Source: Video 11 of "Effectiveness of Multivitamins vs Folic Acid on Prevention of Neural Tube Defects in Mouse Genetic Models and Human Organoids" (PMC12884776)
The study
The authors grow neural tube-like organoids from human iPS cells in Matrigel (a 6-day induction giving a neuroectoderm tissue around a lumen) and compare how folic acid alone, multivitamins/minerals or inositol alone affect cell behaviours, in wildtype organoids and in organoids lacking the histone acetyltransferase (HAT) domain of GCN5. They also test the supplements in mouse mutants.

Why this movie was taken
It is one of a set filmed to count mitoses in each genotype and medium. This organoid is GCN5ΔHAT (printed label "GCN5 KO_INO"), made by CRISPR-Cas9 in the H2B-EGFP WTC iPSC line and grown with inositol alone added. Green is H2B-EGFP, a histone tag marking chromatin in nuclei and mitotic chromosomes. Single panel, spinning disc confocal, filmed between days 5 and 6 of induction. One frame every 3 min for 3 h (clock printed, h:min:s). Scale bar 15 µm.

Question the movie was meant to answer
How many cells divide in a GCN5ΔHAT organoid given inositol, and when and where in the tissue do they divide?

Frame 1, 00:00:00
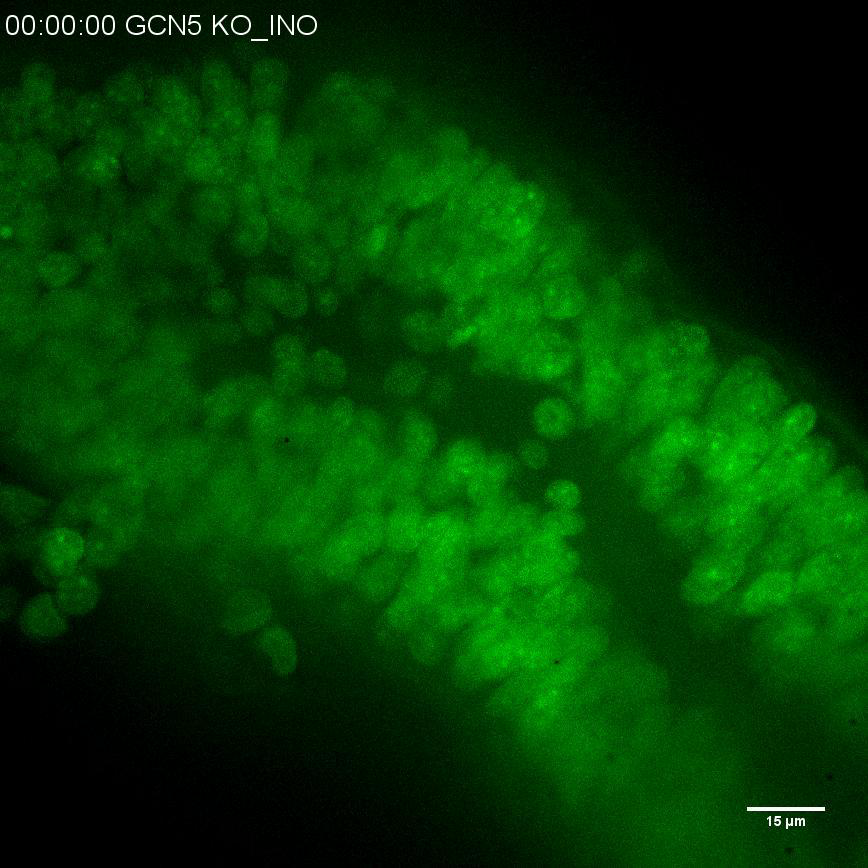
This organoid is a human neuroepithelium: neural progenitors packed as a pseudostratified wall, apical ends facing a shared lumen and basal ends facing the Matrigel. H2B-EGFP shows only their chromatin, so cell bodies, membranes and spindles are inferred. Elongated nuclei lie across the wall at staggered depths on both sides of the oblique lumen, as expected for a tissue one cell thick whose cells each span it. In other neuroepithelia, nuclei move basally for S phase and return in G2 to divide at the apical surface, so mitoses should appear beside the lumen.

GCN5 normally acetylates histones, notably H3K9, supporting transcription; these cells lack that catalytic domain. The movie asks how often, when and where they divide with inositol alone, which feeds phosphoinositide synthesis.

Now the wall is mostly in interphase, with broad, speckled nuclei. One compact bright bar at the lumenal edge is probably a metaphase plate seen edge-on, and another dense body slightly deeper is a weaker candidate; later frames must show separation. Small round nuclei, one ring-like, sit in the lumen, probably shed or dying cells, though cells bulging from the wall above or below this plane could look similar. A few loose nuclei also lie outside the basal surface.

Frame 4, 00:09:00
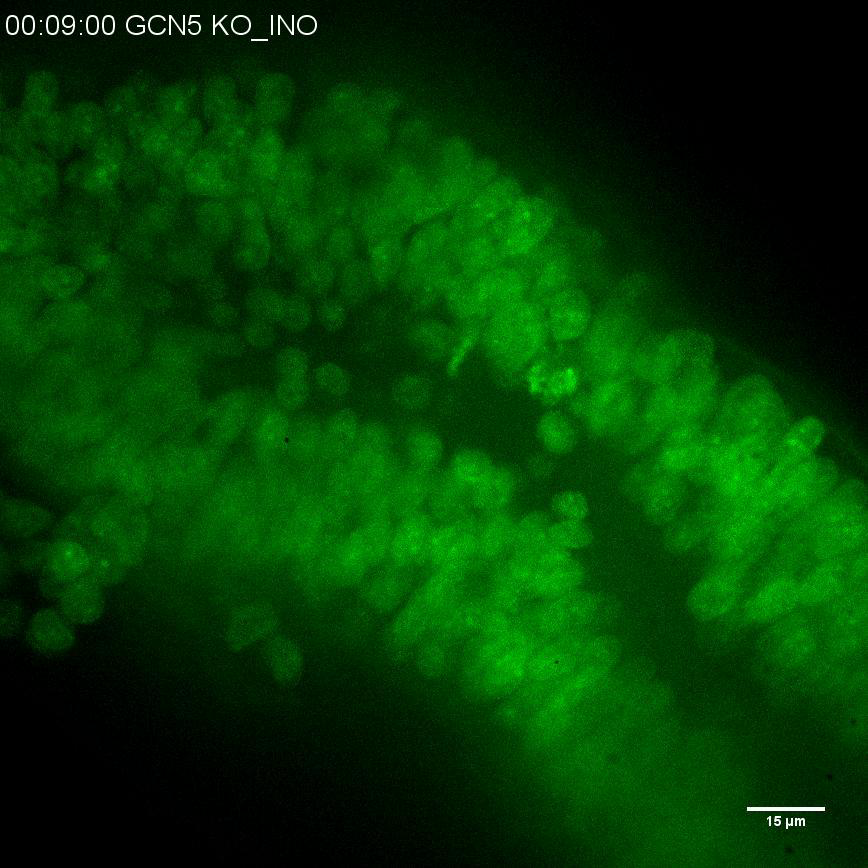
A second progenitor is entering mitosis at the lumenal surface, beside the cell with the bright bar. Its chromatin goes from an oval, speckled nucleus to coarse, bright, irregular clumps with no smooth nuclear outline within about 6 min, and stays clumped at 9 min. That fits prophase to prometaphase: condensin compacts the chromosomes, the envelope breaks down, and the spindle probably starts capturing kinetochores. A dying nucleus would more likely round into smooth dense balls, but only alignment will settle it.

The neighbour's bar persists as a narrow plate, strengthening the metaphase reading; its chromatids have not separated, so anaphase has not begun. The plate now stands roughly perpendicular to the lumenal surface, which implies a spindle lying in the plane of the epithelium, the orientation that in other neuroepithelia leaves both daughters apical.

The deeper dense body no longer stands out, so I would drop it as a mitosis candidate. Both mitoses are apical, so loss of HAT activity has not prevented mitotic entry or apical positioning here.

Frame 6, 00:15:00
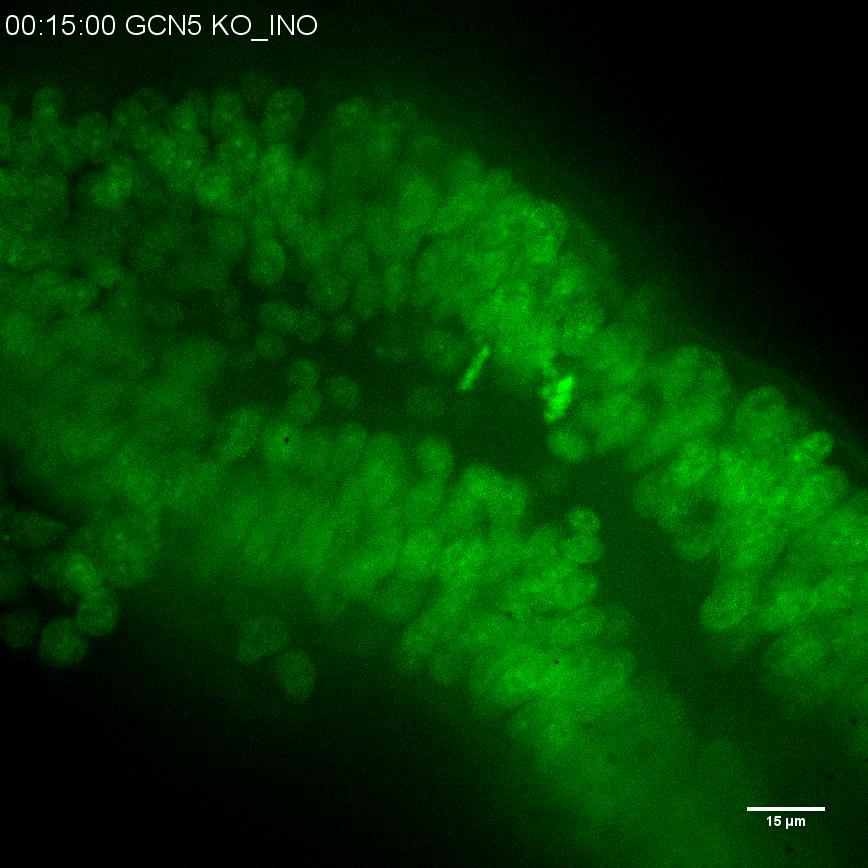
The second progenitor has gathered its chromosomes toward its spindle equator, supporting mitosis rather than death. The scattered clumps at 9 min become one thick bar by 12 min, so most of this congression took about one frame interval. Microtubules attached to kinetochores, helped by chromosome motors, probably did the work. By 15 min the mass is steeper and ragged again, with a small projection toward the wall. The spindle has probably rotated or tilted while some chromosomes still lag; a changed view of an uneven plate, or an overlapping nucleus, could look similar. I would call it late prometaphase to early metaphase.

Its neighbour still holds an unseparated plate, now for at least 15 min, and the plate keeps its steep angle to the lumenal surface. The spindle checkpoint or spindle positioning may be delaying anaphase, but its unknown start and one cell cannot show a GCN5 effect. No third mitosis is evident, so the tally remains two entries and no completed divisions.

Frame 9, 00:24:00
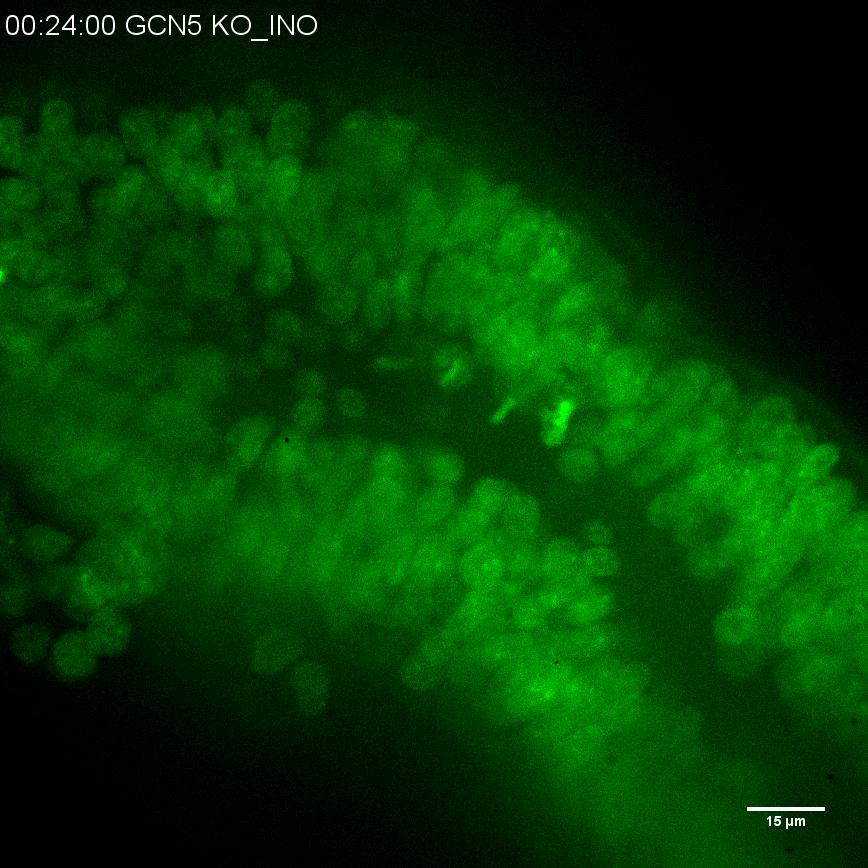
The first progenitor has released its sister chromatids: between 18 and 21 min its single plate is replaced by two shorter, dimmer, parallel bars flanking its former position. They are about 9 µm apart at 21 min and 12 µm at 24 min, so most separation was fast. The spindle checkpoint was presumably satisfied, letting APC/C and separase cut cohesin while the spindle pulled and pushed the sets apart. The bar farther from the second mitotic cell overlaps a nuclear haze, so a separate mitosis is not fully excluded. Separation runs along the lumenal surface, supporting the planar spindle inferred earlier and keeping both chromatin sets apical; cytokinesis is invisible here.

The second progenitor remains unseparated. Its chromatin is a compact bar at 18 min, broader at 21 and ragged at 24, probably from spindle tilting or incomplete alignment.

A faint thin bar farther along the lumen is a possible third mitosis, perhaps out of focus. The tally is two clear mitoses, one in anaphase.

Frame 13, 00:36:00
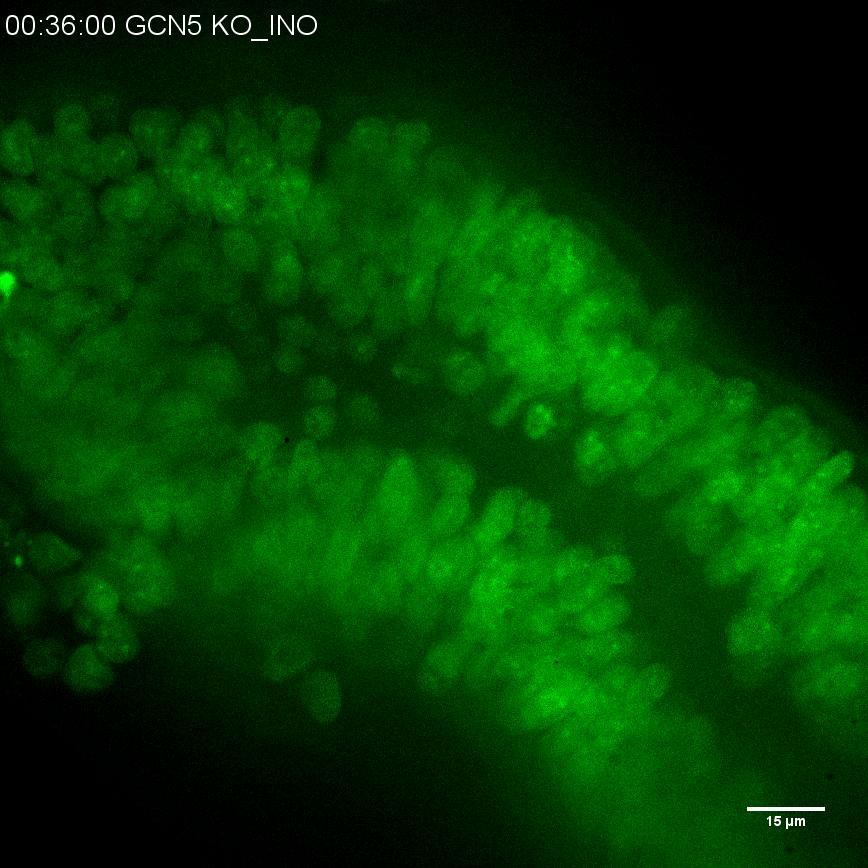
The second progenitor has now separated its chromatids, following its neighbour by about 12 min. Its chromatin opened into a ring-like oval at 27 min, as a plate turned partly face-on would, and compacted at 30. This favours the earlier spindle-tilting explanation over lagging chromosomes. By 33 min two clumped masses stood about 8 µm apart, and at 36 about 12 µm, roughly along the lumenal surface, so anaphase again was largely planar and both sets stayed apical. From visible condensation at 3 min, mitotic entry to anaphase took roughly 30 min, giving no sign of prolonged arrest in this cell.

The first division is probably in late telophase or early G1: its more distinct chromatin bar has dimmed and broadened, consistent with decondensation, while overlap still obscures its sister's outline.

The faint third bar faded into a pale oval without visibly separating, so I would not count it. A dense body at the field margin could be mitotic or pyknotic. The tally is two chromatid separations, both apical; cytokinesis remains unseen.

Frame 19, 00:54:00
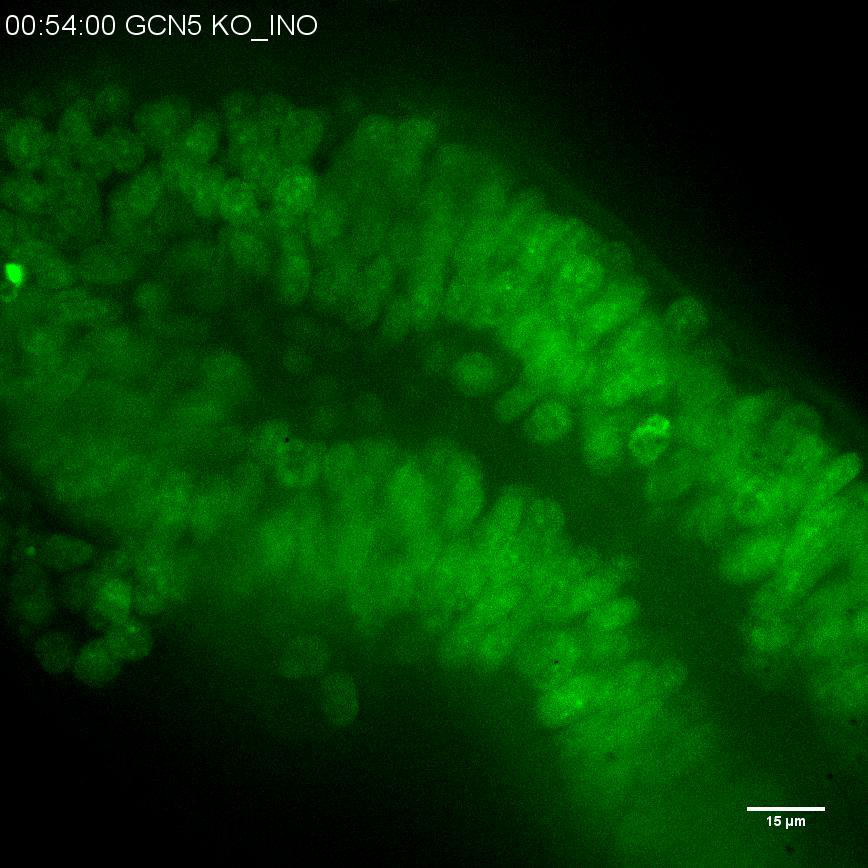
A third progenitor is entering mitosis, in the same wall as the first two and just to the basal side of one daughter from the second division. Its nucleus is an oval with coarsening texture at 48 min, breaks into bright thread-like clumps at 51, and shortens from about 13 to 9 µm by 54, with chromatin crowded around a darker centre. This fits late prophase passing into prometaphase as condensin compacts the chromosomes; envelope breakdown and cell rounding are probable but unlabelled. Death is less likely given the threads, but alignment must confirm it.

The second division's daughters are rebuilding interphase nuclei. Their clumped chromatin becomes ring-like from about 39 to 45 min, then smoother, rounder and dimmer, consistent with envelope reassembly and decondensation. They remain about 11 µm apart beside the lumen, with no sign of basal return yet.

The dense body at the field margin stays compact without separating, so it is more probably pyknotic. The tally is three entries and two chromatid separations.

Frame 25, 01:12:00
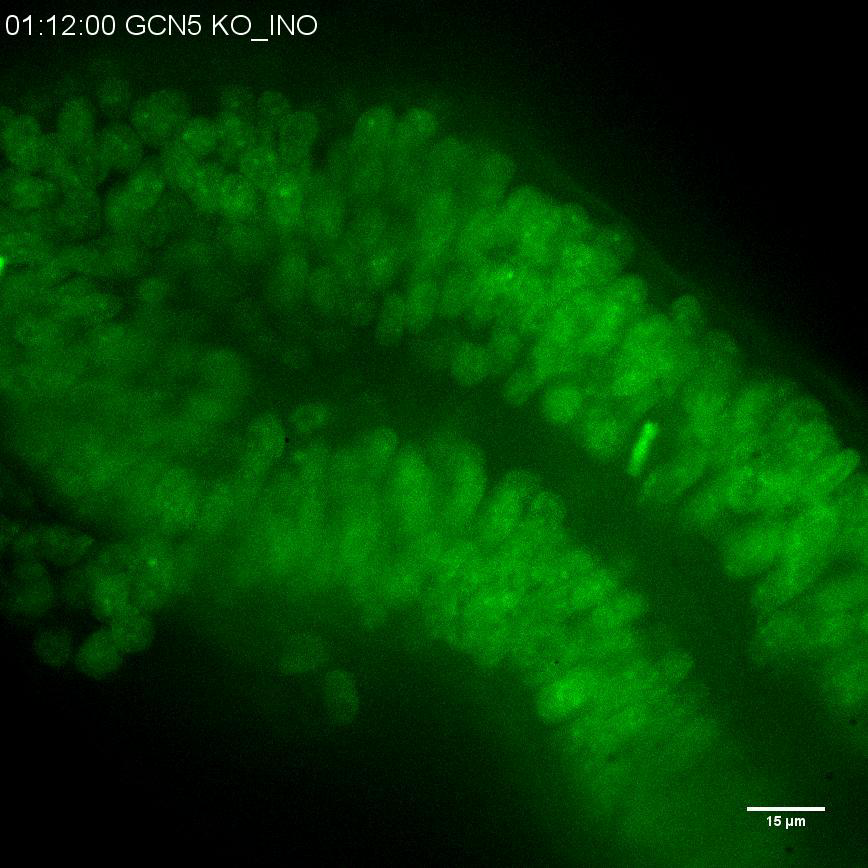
The third progenitor has assembled a metaphase plate, confirming mitosis over death. Its chromosomes form a hollow ring at 57 min and 1:00, then an uneven bar by 1:03 and a sharp plate about 11 µm long by 1:12. In other cells, prometaphase chromosomes ring the forming spindle before end-on kinetochore attachments align them (PMC5832872), which probably happened here; a turning plate could contribute. As the ring forms, the chromatin also comes about 3 µm closer to the lumen, probably the last step of apical rounding, though shape change shifts its centre too. The plate stands at the lumenal edge, steep to the surface, implying another planar spindle. About 21 min after visible threads its chromatids remain together, still short of the roughly 30 min its predecessor took to reach anaphase.

Beside it, a thin bar emerges by 57 min, sharpens by 1:06–1:09 and is replaced by dim haze at 1:12. The bars are not parallel, so they are not one cell's separating chromatids. This is probably a fourth apical mitosis, but its loss could mean anaphase or drift from the focal plane.

The tally is three clear mitoses, one probable, and two observed chromatid separations.

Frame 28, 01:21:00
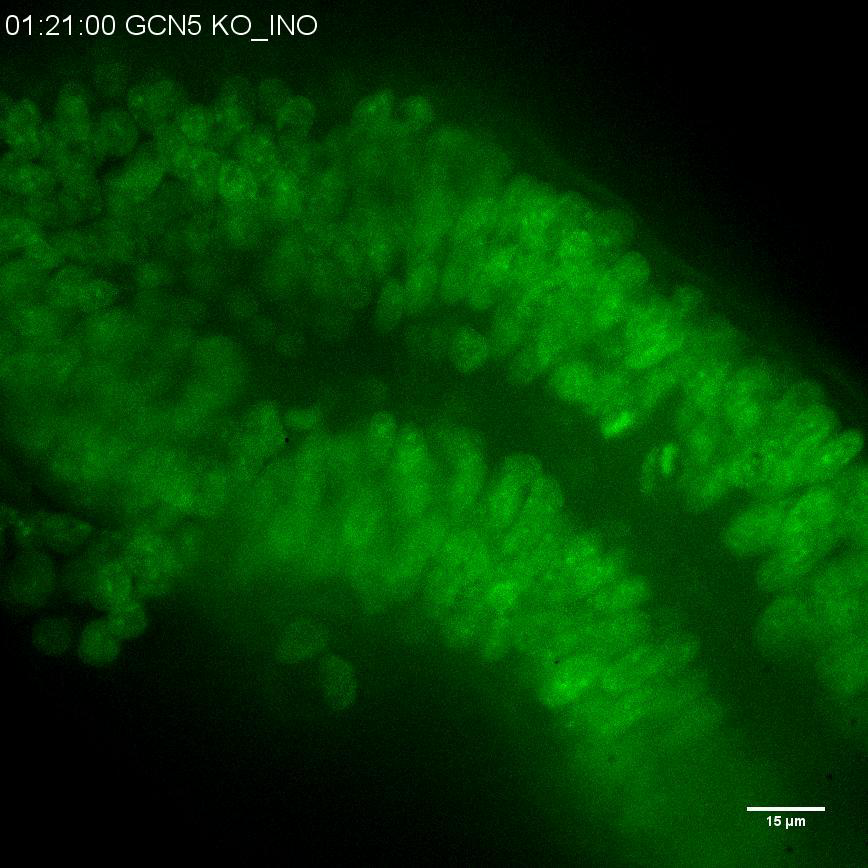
The third progenitor has segregated its chromosomes, completing the sequence from visible threads to anaphase in about 24 min, against roughly 30 min for the second. Its sharp plate at 1:12 gave way by 1:15 to two ragged masses about 8 µm apart, probably because chromosome arms trailed behind the kinetochores being pulled poleward. By 1:18 the sets had compacted into short bars about 11 µm apart, and they barely moved farther by 1:21, as expected in late anaphase to telophase. Separation again ran along the lumenal surface, so both sets stayed apical. The bars are no longer parallel, probably because the daughters are turning; cytokinesis remains unseen.

A pale band lies beside one daughter's bar, where the probable fourth mitosis faded. It could be that cell's chromatin or an overlapping nucleus, and overlap may have added to the raggedness at 1:15. No separate fourth pair is resolved, so that division stays unconfirmed.

The tally is three chromatid separations, all apical and in the same wall.

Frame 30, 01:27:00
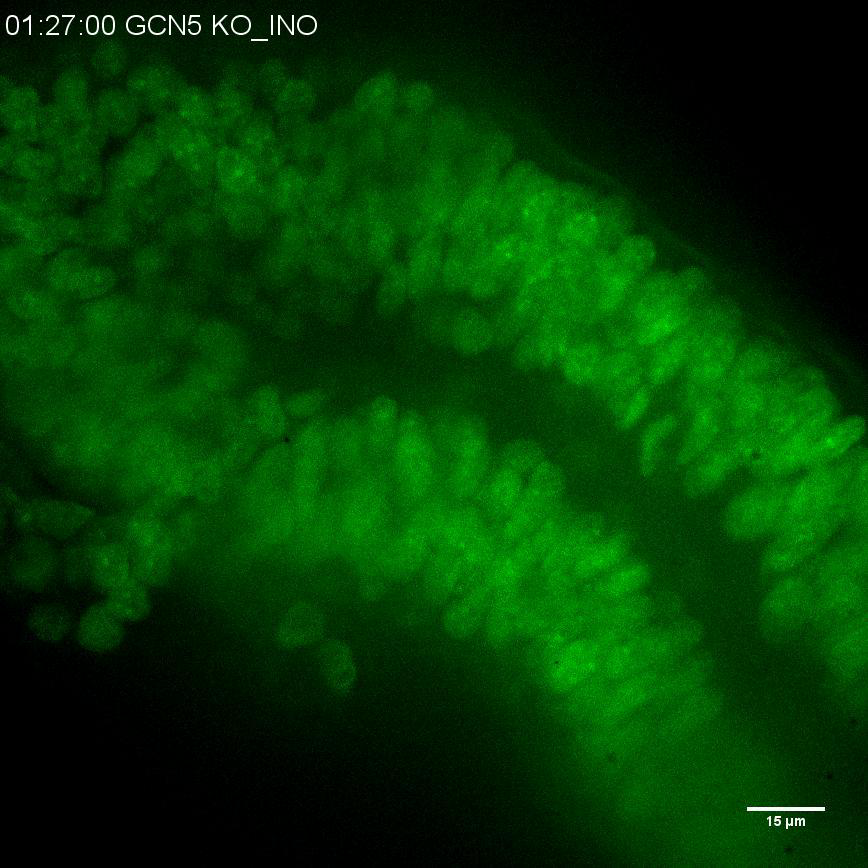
The third division appears to be leaving telophase, its daughters starting to rebuild interphase nuclei about 12 min after chromatid separation. One daughter's bright bar is shorter and rounder at 1:24, and by 1:27 a dim, slender oval lies in about that place; the other has already lost its sharp bar by 1:24. This fits falling CDK1 activity, chromatin decondensation and envelope reassembly, though tissue drift and a probable small focus change may add to the dimming. The profiles, now about 9 µm apart rather than 12, remain beside the lumen. The narrowing may reflect relaxation after spindle disassembly, or different nuclei entering the plane.

The pale band beside the second daughter has not resolved into a separate chromatid set. It blurs with that daughter at 1:24, and one curved, elongated profile remains at 1:27, possibly either nucleus. The probable fourth mitosis therefore stays unconfirmed.

No new condensation is evident, so the tally remains three chromatid separations, all apical.

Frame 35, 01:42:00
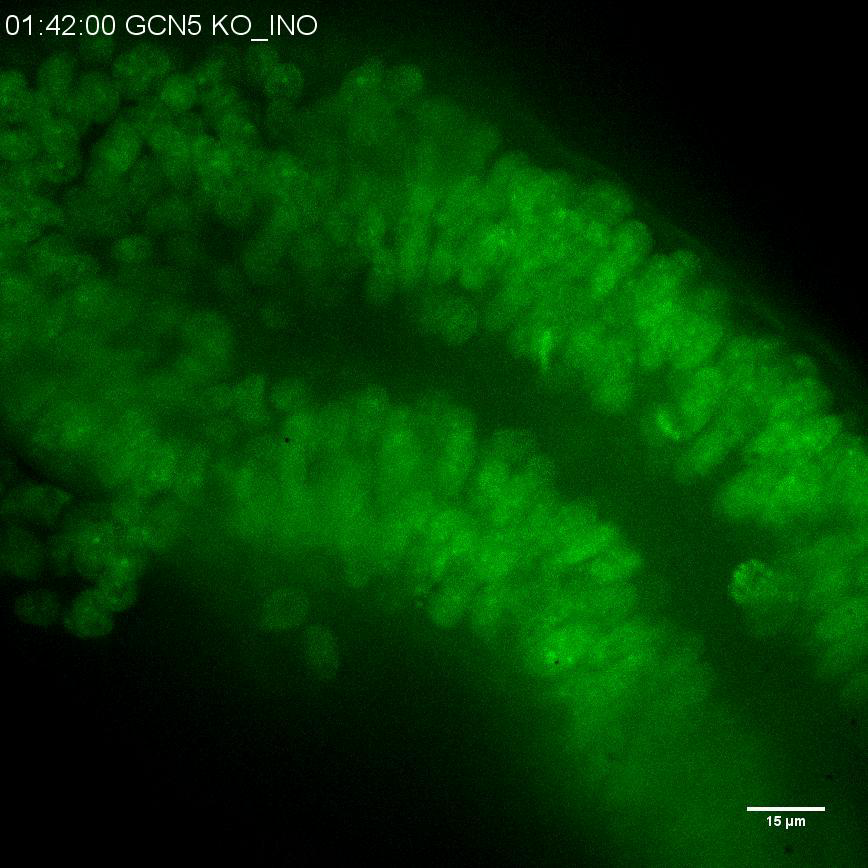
The neuroepithelium now shows a new group of likely mitoses, again apical and in the same wall. The clearest is a thin chromatin bar that appears at the lumenal edge by 1:33 and persists unsplit to 1:42, steep to the surface. It is probably a metaphase plate on a planar spindle; its abrupt appearance suggests that it entered the focal plane already aligned.

Farther along the lumen, another nucleus gathers into coarse clumps by 1:36 and a rounded, bulging, ring-like mass about 8 µm across by 1:39–1:42. This fits prometaphase, although a dying cell is possible until its chromosomes align.

Where the third division's daughter had faded to a pale, hollow oval by 1:30, a bright bar appears at 1:39 and curves by 1:42. Rapid recondensation of a newborn nucleus is unlikely, so this is probably another cell, perhaps the unconfirmed fourth mitosis returning to focus. It lies nearly parallel to the surface, leaving its stage and spindle orientation unclear.

Confirmed chromatid separations remain three.

